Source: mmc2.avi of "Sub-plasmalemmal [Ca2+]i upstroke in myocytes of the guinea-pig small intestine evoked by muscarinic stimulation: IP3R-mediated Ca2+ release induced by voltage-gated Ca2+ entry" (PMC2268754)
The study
The authors isolate single smooth muscle cells from the longitudinal muscle of guinea-pig ileum, activate their muscarinic receptors with carbachol, and study where the resulting calcium signals come from.

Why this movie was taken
It pairs fast confocal calcium imaging with membrane potential recording (perforated patch, current clamp) in one cell. Carbachol (10 µM) is puffed from a nearby micropipette. Left: one optical slice of the cell loaded with fluo-4 (brighter when calcium rises), shown in false colour as F/F0, fluorescence relative to before carbachol; the cell is magenta in the first frame, where F/F0 is about 1. Upper right: membrane potential (mV). Lower right: F/F0 over time, green for the whole slice, red for 12 small regions chosen by the authors. Images are about 54 ms apart. The short black bar is unlabelled (pulse or time scale); no clock or spatial scale is shown.

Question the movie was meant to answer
How does calcium change across the cell after carbachol, where and when, and how does this relate to the membrane potential?

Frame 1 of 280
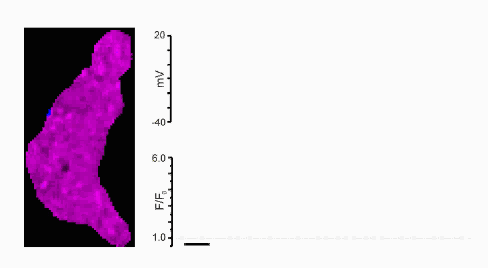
This is a single smooth muscle cell from the longitudinal layer of guinea-pig ileum, which shortens when cytosolic calcium rises and calmodulin activates myosin light-chain kinase. In the gut, acetylcholine drives it through muscarinic receptors, and carbachol stands in for that transmitter here. From other work, M3 receptors act through Gq and phospholipase C to make IP3, which opens IP3 receptors on the sarcoplasmic reticulum. M2 and M3 receptors together open TRPC cation channels (mainly TRPC4), depolarizing the membrane until L-type channels fire action potentials and admit calcium. Ryanodine receptors may amplify either source. Recording voltage alongside calcium images asks which comes first: a rise that follows spikes would favour entry, whereas a local rise spreading from particular sites would favour store release.

For now the cell is at rest. Calcium is near baseline throughout the slice, with F/F0 close to 1 and only fine mottling. One tiny elevated patch at the cell margin could be a small local release, but is more probably ratio noise where baseline dye signal is weak. Dividing by F0 also hides the nucleus and reticulum, so the even signal doesn't mean an even interior. No voltage is plotted yet, so the resting potential is still unknown.

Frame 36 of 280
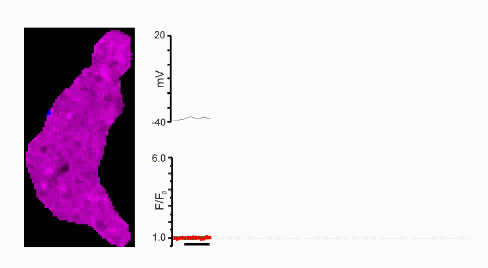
The cell is still resting, with no clear carbachol response yet. The voltage record shows a resting potential near -39 mV, drifting up by about 2-3 mV and partly falling back, with no action potentials. The upward drift starts before the bar does, so it is more probably spontaneous membrane fluctuation than early TRPC current. L-type channels may open occasionally at this potential, but any entry must be balanced by extrusion and reuptake, because F/F0 stays near 1 in the whole slice and in the chosen regions.

The elevated patch at the margin persists unchanged for about 0.75 s, far longer than typical calcium sparks, which strengthens the weak-baseline explanation. The trace has just reached the end of the bar, which spans roughly 0.5 s at the stated image interval, compatible with the expected puff. If it does mark carbachol, the silence would fit the delay expected for drug arrival, G-protein activation and IP3 build-up; otherwise, carbachol may not have been applied yet.

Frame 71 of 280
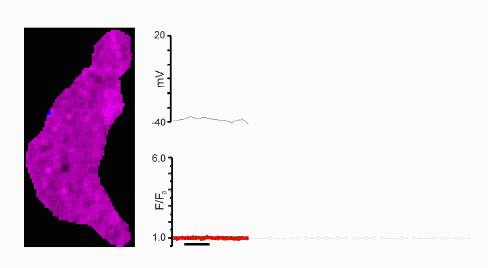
The cell has just discharged a local calcium release while its membrane is still polarized. Beneath the bulge on the concave side, calcium jumps within one 54-ms image to an F/F0 of very roughly 1.6 in a compact patch, then fades: here it is already weaker and more spread out. No earlier image shows a comparable patch there, yet it is too small to lift the traces for the whole slice or the chosen regions from 1.

No action potential or depolarization precedes it. The membrane is near -38 mV one image before the release, about -40 mV with it and -41 mV now. This argues against spike-driven L-type entry as the trigger and favours a sarcoplasmic reticulum site opening, probably through ryanodine receptors, IP3 receptors or both. The small hyperpolarization starts with the release, as expected if nearby calcium-activated potassium channels open, although it is still close to the earlier voltage drift. In ileal myocytes, local store release opens BK channels at rest, and carbachol does so through M3 receptors and IP3 (PMC7831928).

If the bar marks carbachol, the release comes about 0.7 s after its end; a spontaneous event remains possible.

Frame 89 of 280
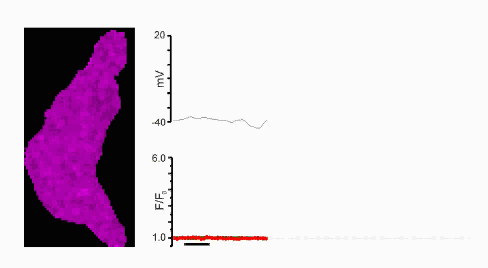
The cell has not launched a calcium wave. The release beneath the concave bulge fades within about 0.25 s of its peak without spreading. A second compact rise, similarly strong, then flashes at the opposite, convex margin and is largely gone in the next 54-ms image. That brevity and confinement suggest spark-like release from peripheral reticulum, probably through ryanodine or IP3 receptors.

The membrane meanwhile keeps hyperpolarizing, to about -45 mV some 0.25 s after the first release began, then recovers to roughly -39 mV in about 0.16 s. Subsurface release that opens BK channels would do this, and the fall did begin with the first release and continue through the second; two events are too few to prove the link. The recovery could be those channels closing or the first cationic current; it is still only back to rest.

The outline and fine mottling changed abruptly in the latest image, probably from a new baseline or cell mask, so the long-lived marginal patch vanishing isn't a calcium change. Both calcium traces stay near 1.

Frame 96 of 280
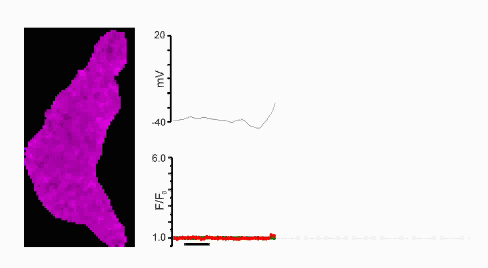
The cell is now depolarizing in earnest, and its first calcium rise large enough to register in the regional trace follows the start of that depolarization. The membrane climbs smoothly from about -39 to -26 mV in about 0.16 s, steepening without a spike. It has gone well past rest, so this probably marks the muscarinic cation current, carried mainly by TRPC4 from other work (PMC7831928), or another inward current.

Calcium rises again in a compact patch at the concave bulge, at the very site that discharged about 0.5 s ago at rest. The patch then weakens as slightly raised calcium appears along the neighbouring margin. The trace for the chosen regions steps up to about 1.2, while the whole-slice trace stays near 1, so the signal is still local and peripheral. L-type channels starting to open, or release from peripheral reticulum, could each explain this. The accelerating depolarization fits L-type recruitment, while the return to a site that opened without depolarization favours release. No wave has formed yet.

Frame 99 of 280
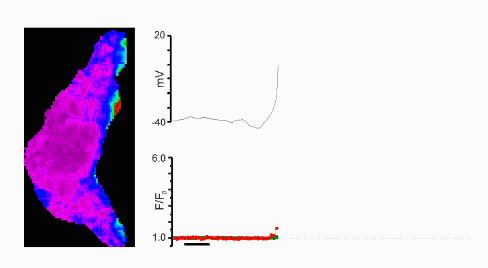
The cell now fires an action potential, and calcium rises beneath its membrane with it. The slow depolarization turns abruptly into an upstroke, from about -26 mV to near 0 mV within one 54-ms image, which in this muscle is normally carried by L-type calcium channels.

Calcium rises almost together along the concave margin and at both ends, with a smaller patch on the far lower margin, and falls off inward. That pattern suits entry through the membrane better than a wave from one site. Entry alone doesn't easily explain the hot spot at the concave bulge, since voltage should be nearly uniform across the cell. That spot already discharged before the depolarization, so amplification by peripheral reticulum through ryanodine or IP3 receptors is a good candidate, though clustered channels or a thin edge with little volume to fill could contribute. In the paper's other recording of this cell, the same bulge also lights first.

A sharply bounded oval in the middle, probably the nucleus, stays near baseline. The regional trace reaches about 1.6 while the whole-slice trace barely lifts, so most of the interior has yet to respond.

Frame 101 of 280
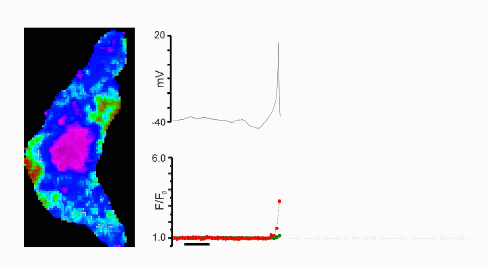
The cell completes its action potential while calcium keeps rising. In about 50 ms the membrane passes from near 0 mV to a peak around +15 mV and falls back to roughly -36 mV. Such fast repolarization usually combines closure of L-type channels with opening of BK and voltage-gated potassium channels; calcium beneath the membrane would help open BK.

Calcium is now modestly raised through most of the cytoplasm, with much higher patches. The concave hot spot has widened inward and along the margin, so a thin-edge effect alone no longer explains it. A second strong site appears on the opposite, convex margin, beyond the near-baseline nuclear oval, with a smaller one farther along. These separate sites look recruited by the spike, not reached by one travelling wave. Spike-driven entry probably triggers peripheral reticulum release there, through ryanodine receptors, IP3 receptors or both, though clustered L-type channels remain possible. The trace for the chosen regions reaches about 3.3. The whole-slice trace reads only about 1.15, but it trails the image, in which the cytoplasm has already risen.

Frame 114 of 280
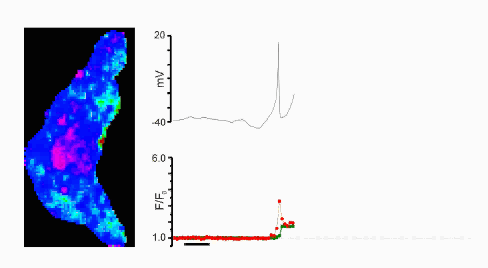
The cell is recovering from its spike while the muscarinic drive depolarizes it again. After bottoming near -37 mV, the membrane accelerates smoothly to about -21 mV, probably on persistent TRPC4 current with L-type channels joining in. It has already passed the level where the first upstroke steepened, but no second spike has appeared.

The peripheral hot spots fade within about 0.16 s, and the regional trace falls from 3.3 to below 2. The whole slice instead holds at about 1.7, which fits spreading by diffusion plus uptake and extrusion at the release sites. Little depolarization is needed to hold such a level: in this cell's other recording, the whole slice stays near 1.9 for about 2 s after one spike, mostly near rest, while the bulge keeps relighting. Slow clearance, repeated local release or both could sustain it.

The presumed nucleus fills gradually from its concave-facing side, probably by diffusion through nuclear pores, as shown in heart cells (PMC6373492).

As the membrane depolarizes, the concave bulge brightens again and a compact new site appears along that margin beside the nucleus. Renewed entry, store release or both could explain this.

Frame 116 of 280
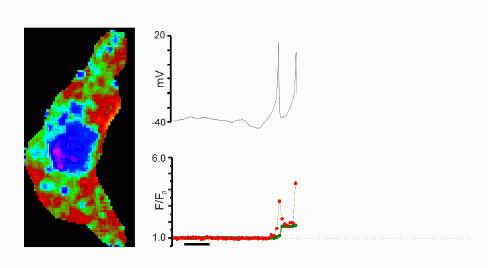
The cell fires a second action potential, and calcium takes another step up through almost the whole cytoplasm within one 54-ms image. The membrane goes from about -21 mV to a peak near +9 mV and is already back near -20 mV. This confirms that the preceding depolarization was heading for another spike.

The spike peaks lower than the first, perhaps because L-type channels are partly inactivated, yet the regional trace reaches about 4.4 against 3.3 before. Much of that difference is calcium left from the first spike: the regional step is about 2.4 now against 2.1 then, so the two spikes mobilize similar amounts. Equal or larger steps from a smaller spike still allow some priming of ryanodine and IP3 receptors by residual calcium and IP3, but do not require it.

Calcium is highest at the concave bulge's edge and strong at several separate cytoplasmic areas, suggesting near-synchronous recruitment, though a fast wave between images isn't excluded. The presumed nucleus stands out as a sharply bounded low region, rising only modestly because calcium must diffuse in. The whole-slice trace, still near 1.8, appears to lag this image again.

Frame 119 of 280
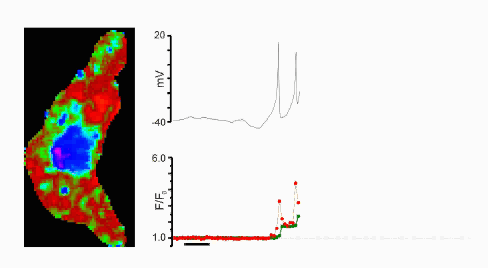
The cell carries its calcium rise further inward and around the nucleus even though the second spike is over. Within about 50 ms the sharp peak at the concave bulge's edge fades, and calcium becomes about as high deeper in the bulge. The convex cytoplasm beside the nucleus, less raised a moment ago, climbs toward the same level. Diffusion of spike-borne calcium probably explains part of this, but a late rise so far from the bulge, with the membrane well below its peak, also suggests continuing reticulum release through ryanodine or IP3 receptors. The regional trace falls from about 4.4 to 3.2 while the whole slice climbs from 1.8 to 2.3, so calcium is evening out, and probably still growing.

The nuclear area still lags, gaining mainly at its rim.

The membrane repolarizes only to about -27 mV, against -37 mV before, and is already near -18 mV. Larger cation current, which calcium potentiates in these myocytes (PMC7831928), probably opposes the potassium currents and favours another spike.

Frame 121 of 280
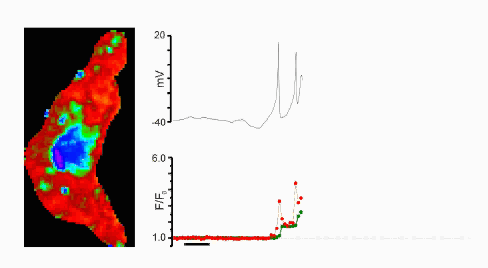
The cell does depolarize again, but its third spike is blunted as calcium becomes high through nearly all the cytoplasm. Over about 50 ms the membrane climbs from -18 mV to a rounded peak near -8 mV and turns down, after peaks of +15 and +9 mV. L-type channels are probably increasingly inactivated by calcium and by the shallower repolarization, and muscarinic receptors themselves suppress this current in guinea-pig ileal myocytes (PMC7831928). Calcium-activated potassium current and the open cation conductance could also damp the upstroke.

Calcium still rises, from about 3.2 to 3.5 in the regional trace and from 2.3 to 2.6 across the slice. The remaining cytoplasmic gaps fill broadly, including both ends, with no sharp new hot spot. A small spike with such a widespread gain fits continued reticulum release, probably through IP3 receptors, plus some entry, but slow clearance and diffusion also contribute.

The presumed nucleus fills inward, mostly from its concave-facing rim. A few small cytoplasmic spots stay low, perhaps organelles holding dye with high baseline fluorescence.

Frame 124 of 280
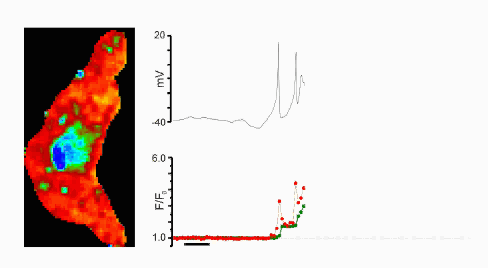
The cell keeps raising its calcium while the membrane falls back from its third peak, so calcium gain and spiking are separating. Over about 50 ms the membrane sags from near -8 to about -14 mV, without the deep repolarization of the first two spikes. Meanwhile the regional trace climbs from about 3.5 to 4.1 and the whole slice from 2.6 to 2.9. The gain spans both arms of the cell, with no travelling front. This favours continuing IP3-receptor release, perhaps reinforced by ryanodine receptors. Still, at -14 mV L-type channels that haven't inactivated can keep admitting calcium, and TRPC4 current probably holds the membrane there.

The presumed nucleus now fills quickly across most of its area, consistent with diffusion down a steeper gradient. A sharply bounded strip at its convex side barely rises despite calcium-rich cytoplasm beside it. It may be a nucleolus or another poorly accessible compartment, or a region of high baseline dye signal; a low strip also stands there in this cell's other recording, so it is probably a fixed structure.

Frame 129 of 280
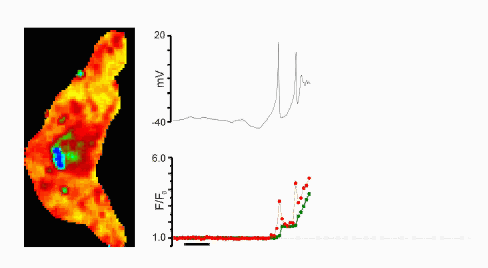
The cell now holds a depolarized plateau while its calcium keeps climbing without full action potentials. Over about 0.1 s the membrane wavers by only 2-3 mV around -13 mV, probably because TRPC4 current balances potassium current with many L-type channels inactivated. Yet the whole slice rises from about 2.9 to 3.75 and the regional trace from 4.1 to 4.7, past its earlier spike peak. Both arms brighten in broad patches with no advancing front.

This climb is more than the aftermath of spikes: in the same cell's other recording, the membrane repolarizes fully after each of the first two spikes and whole-slice calcium then stays nearly flat. Something here keeps supplying calcium. Sustained IP3-receptor release is a strong candidate, but that recording has no plateau either, so non-inactivated L-type channels and TRPC4 could still supply calcium at this voltage.

Most of the presumed nucleus approaches cytoplasmic levels, consistent with diffusion; the strip lags, rising mainly at its rim. If the bar marks the puff, the first calcium rise in the regional trace came about 1.2 s after it ended.

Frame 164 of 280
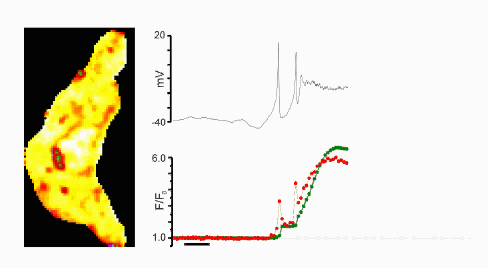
The cell brings its calcium rise to a peak and starts to recover, with no further action potentials. Over about 0.75 s the whole slice climbs from roughly 3.75 to 6.6, steeply then flattening, and eases to about 6.5. The chosen regions, which led throughout the spikes, are overtaken by the whole slice on the way up, peak near 6.0 and slip to about 5.7, so the gain is now as much in the interior as at the early hot spots. Meanwhile the membrane sags from about -13 to -17 mV and levels off. Most of the gain thus comes without spikes, strengthening the case for IP3-receptor release, though plateau entry could contribute. Store depletion, receptor inactivation and growing uptake and extrusion probably end the rise; dye saturation may also flatten it.

The presumed nucleus fills last, then overtakes much of the cytoplasm and stays high. It has few clearance routes of its own, but fluo-4 also often responds differently in nuclei, so its calcium may not be higher.

The low strip now appears continuous with a thin line along the nuclear border, making perinuclear reticulum or another dye-rich organelle likelier than a nucleolus.

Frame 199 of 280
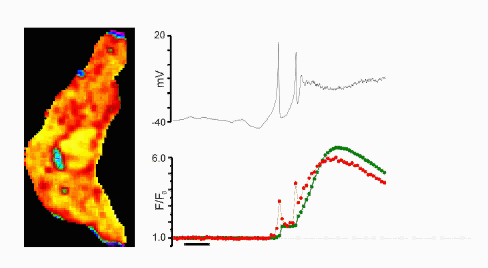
The cell is now clearing calcium faster than it supplies it, even though its membrane is depolarizing again. Over about 0.75 s the whole slice falls steadily from roughly 6.6 to 5.1 and the chosen regions from 5.7 to 4.4, while voltage creeps from about -17 to -10 mV without a spike. Reticulum uptake and plasma-membrane extrusion probably outpace waning release, and L-type channels must be adding little net calcium, perhaps through inactivation. The depolarization could reflect persistent TRPC4 current with calcium-activated potassium channels closing as calcium falls.

Decline is broad, with no retreating front, but deepest in the arm where patches merge above the nucleus. The nucleus falls too yet stays highest, as expected if its calcium must leave largely by diffusion.

Both tips and the lower convex margin drop sharply to near baseline or below; the cell has probably begun to shorten, withdrawing from its fixed outline, rather than clearing calcium only there.

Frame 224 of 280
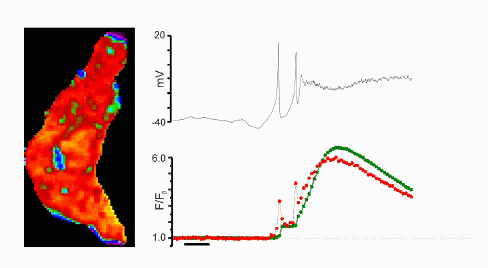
The cell keeps clearing calcium at a nearly constant rate while its membrane stays depolarized. Over about 0.55 s the whole slice falls from roughly 5.1 to 4.0 and the chosen regions from 4.4 to 3.6, yet voltage levels off near -9 mV without spikes. Sustained depolarization therefore isn't enough to maintain the calcium rise, probably because L-type channels are largely inactivated and store release is waning. The nearly straight decline suggests that pumps work near capacity or that residual supply slows clearance; a partly saturated dye could also straighten it.

The nucleus fades toward cytoplasmic levels but remains high, while small low spots emerge in the cytoplasm between it and the concave bulge, perhaps where reticulum or mitochondria take up calcium.

The bulge margin, the earliest hot spot, now drops far below its surroundings. Strong local uptake or extrusion could explain this, but so could tissue withdrawal: the lower convex edge stays low while the opposite concave edge stays high, as expected if the contracting cell shifts within its fixed outline.

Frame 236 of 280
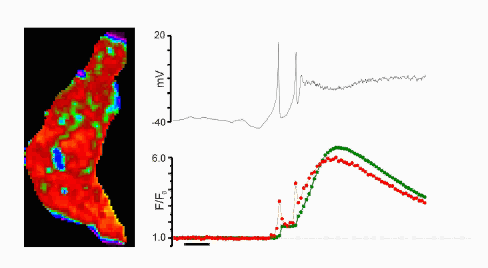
The cell keeps clearing calcium, and the fall is becoming less uniform inside it while the membrane stays depolarized. Over about 0.27 s the whole slice drops from roughly 4.0 to 3.55 and the chosen regions from 3.6 to 3.2, little slower than before. Voltage holds near -8 to -9 mV with slightly larger jitter and no spikes, so any remaining L-type or TRPC4 entry still falls short of uptake and extrusion.

Between the nucleus and the concave bulge, the scattered low spots widen in place and join into an irregular mesh. A low line also emerges along the nuclear border, running to the persistent strip. This layout suggests reticulum taking calcium back, perhaps with mitochondria. However, organelles with high baseline dye signal would give low F/F0 without faster local clearance.

The nucleus fades too but stays slightly above much of the nearby cytoplasm, fitting its slower exit by diffusion. The low margin at the bulge spreads inward, still compatible with local removal or contraction.

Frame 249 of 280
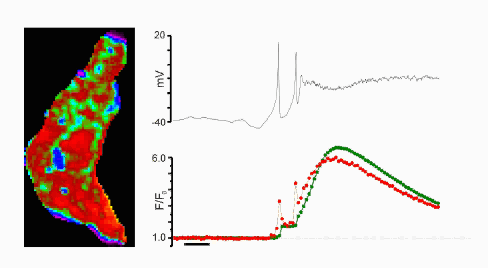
The cell keeps clearing calcium, now more slowly, and the nucleus stays at the high end of a cytoplasm that has become uneven. Over about 0.27 s the whole slice falls from roughly 3.55 to 3.2 and the chosen regions from 3.2 to 2.9, while voltage stays near -9 mV without spikes. The slowing fits pumps with less calcium to move, though plateau entry could also begin to offset a larger share of removal.

The low perinuclear line now runs from the strip round the nucleus's upper and concave-facing sides as a nearly complete ring, merging with the mesh, which spreads up the adjoining arm. The continuity supports perinuclear reticulum, where SERCA could be refilling the store. However, stepped false colour can turn an even decline into sudden structure, and high baseline dye signal there would lower F/F0 without local uptake.

The nucleus fades but exceeds its rim, fitting slow diffusional exit or different nuclear dye behaviour; cytoplasm on its convex side and in the opposite arm is still almost as high. The opposite arm shows little mesh, so reticulum density or contractile shift may differ between arms.

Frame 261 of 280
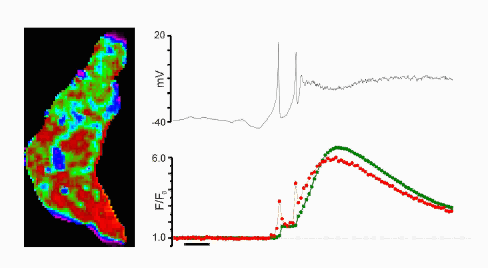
The cell keeps clearing calcium at a slowing rate, and the fall now reaches regions that had stayed high. Over about 0.27 s the whole slice drops from roughly 3.2 to 2.9 and the chosen regions from 2.9 to 2.7. Voltage sags by only 1-2 mV to about -10 mV, within recent jitter, so cation current probably still holds the membrane depolarized.

The low mesh now occupies most of the arm beyond the bulge, and lower patches appear in the convex cytoplasm beside the nucleus and at the base of the opposite arm. They emerge in place, not as a retreating front, which fits distributed reticulum uptake and extrusion, although an even decline crossing a false-colour step would look similar.

The nucleus loses calcium mainly in the part nearest the opposite arm, leaving a shrinking high core, as diffusional exit could produce. The opposite arm still lags, especially along its concave edge, where contractile shift remains possible.

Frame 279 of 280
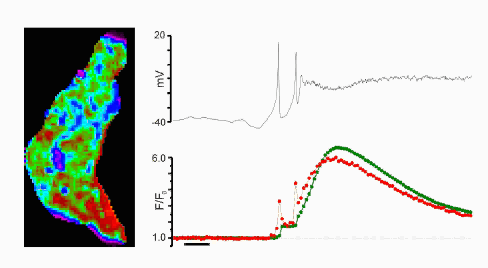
The cell is still clearing calcium at the end of the recording, but more slowly, and its membrane hasn't repolarized. Over about 0.4 s the whole slice falls from roughly 2.9 to 2.6 and the chosen regions from 2.7 to 2.4, while voltage stays near -9 mV without spikes. Pumps probably slow as calcium falls, and residual TRPC4 or L-type entry may now offset more of their work.

The nucleus loses its high core and approaches cytoplasmic levels, as expected from delayed diffusional exit. The mesh deepens in place, and the strip beside the nucleus returns almost to baseline. The opposite arm's interior now falls too, leaving mainly its concave edge high, while its convex margin sinks in places to the resting level or below. That pairing favours contractile shift over slow clearance there.

Overall, a brief local release at the concave bulge came first, while the membrane was still polarized. Depolarization then preceded the larger rise, and spikes recruited peripheral sites, but most of the gain came without spikes, probably through IP3-receptor release. Calcium finally fell during maintained depolarization, so voltage alone doesn't set its level.

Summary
This guinea-pig ileal muscle cell links muscarinic receptors to calcium through two routes known from other work (PMC7831928, PMC10232893): cation channels (mainly TRPC4) depolarize it and recruit L-type entry, while IP3 opens reticulum stores. Times assume 54 ms per image and run from the start of the trace. The bar, probably the puff, spans about 0.25-0.75 s; if it lasts 600 ms, all times stretch by nearly a fifth. A bar of the same length in this cell's other recording means a time scale isn't excluded.

The cell rested near -39 mV. At about 1.45 s the concave bulge released calcium briefly, and the membrane sank to about -45 mV by 1.7 s before depolarizing. The same site brightened again at about 2.0 s. Spikes at 2.1 and 2.5 s peaked near +15 and +9 mV, each adding a similar step of calcium at peripheral sites and across the cytoplasm. A third, blunted spike at 2.6 s led to a plateau. Whole-slice F/F0 was below 3 then, but reached 6.6 by 3.3 s without further full spikes, probably largely through sustained store release. The presumed nucleus filled last. Calcium fell to about 2.6 by 6 s, with the membrane still near -9 mV and the cell probably shortened.

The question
The movie answers where and when clearly, but the sources only partly. The first event is local and precedes depolarization: the bulge discharges at rest (frame 69), and the convex margin follows (76). Depolarization precedes the first rise in the regional trace (94-96). During the first upstroke, calcium rises beneath the concave margin and at both ends (99), then at separate sites (101). The second spike raises almost all the cytoplasm again (116), and the presumed nucleus lags (121).

Voltage and calcium then separate. Most of the rise occurs on a plateau (124-164), and calcium falls while depolarization persists (199-279). Spikes therefore pattern the early rise, but voltage alone doesn't set its level. IP3-receptor release is likely but unproven: no blocker was applied here, plateau entry wasn't measured, and dye saturation and contraction distort late values.

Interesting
1. One bulge site discharged before any depolarization, as a 5-6 mV hyperpolarization began, then lit first with the depolarization (frames 69, 94, 99). In the other recording it also lit first, and it relit repeatedly near rest. It is probably a privileged release site, whose calcium may open BK channels before cation current dominates. The shared site is fairly certain; the voltage link is not. Test: repeat puffs with iberiotoxin, ryanodine or IP3-receptor block, imaging faster.

2. In the other recording, calcium climbed as a staircase: three spikes took the whole slice to about 1.9, 3.0 and 3.6, nearly flat between them, and the membrane repolarized. Here calcium instead ramped to 6.6 on a plateau. The contrast is clear; whether plateau entry or stronger store release causes it isn't. Test: the same puff with voltage clamped near rest, and with L-type or IP3-receptor block.

3. The presumed nucleus filled late and cleared late, beside a persistently low strip that also stands in the other recording (frames 121, 199, 279). Nuclear calcium may integrate the response, as delayed diffusion through pores does in heart cells (PMC6373492); the strip may be reticulum or another organelle. The delay is fairly certain; the identities and true concentrations aren't. Test: nuclear and organelle stains, a nuclear-targeted ratiometric sensor and SERCA block.

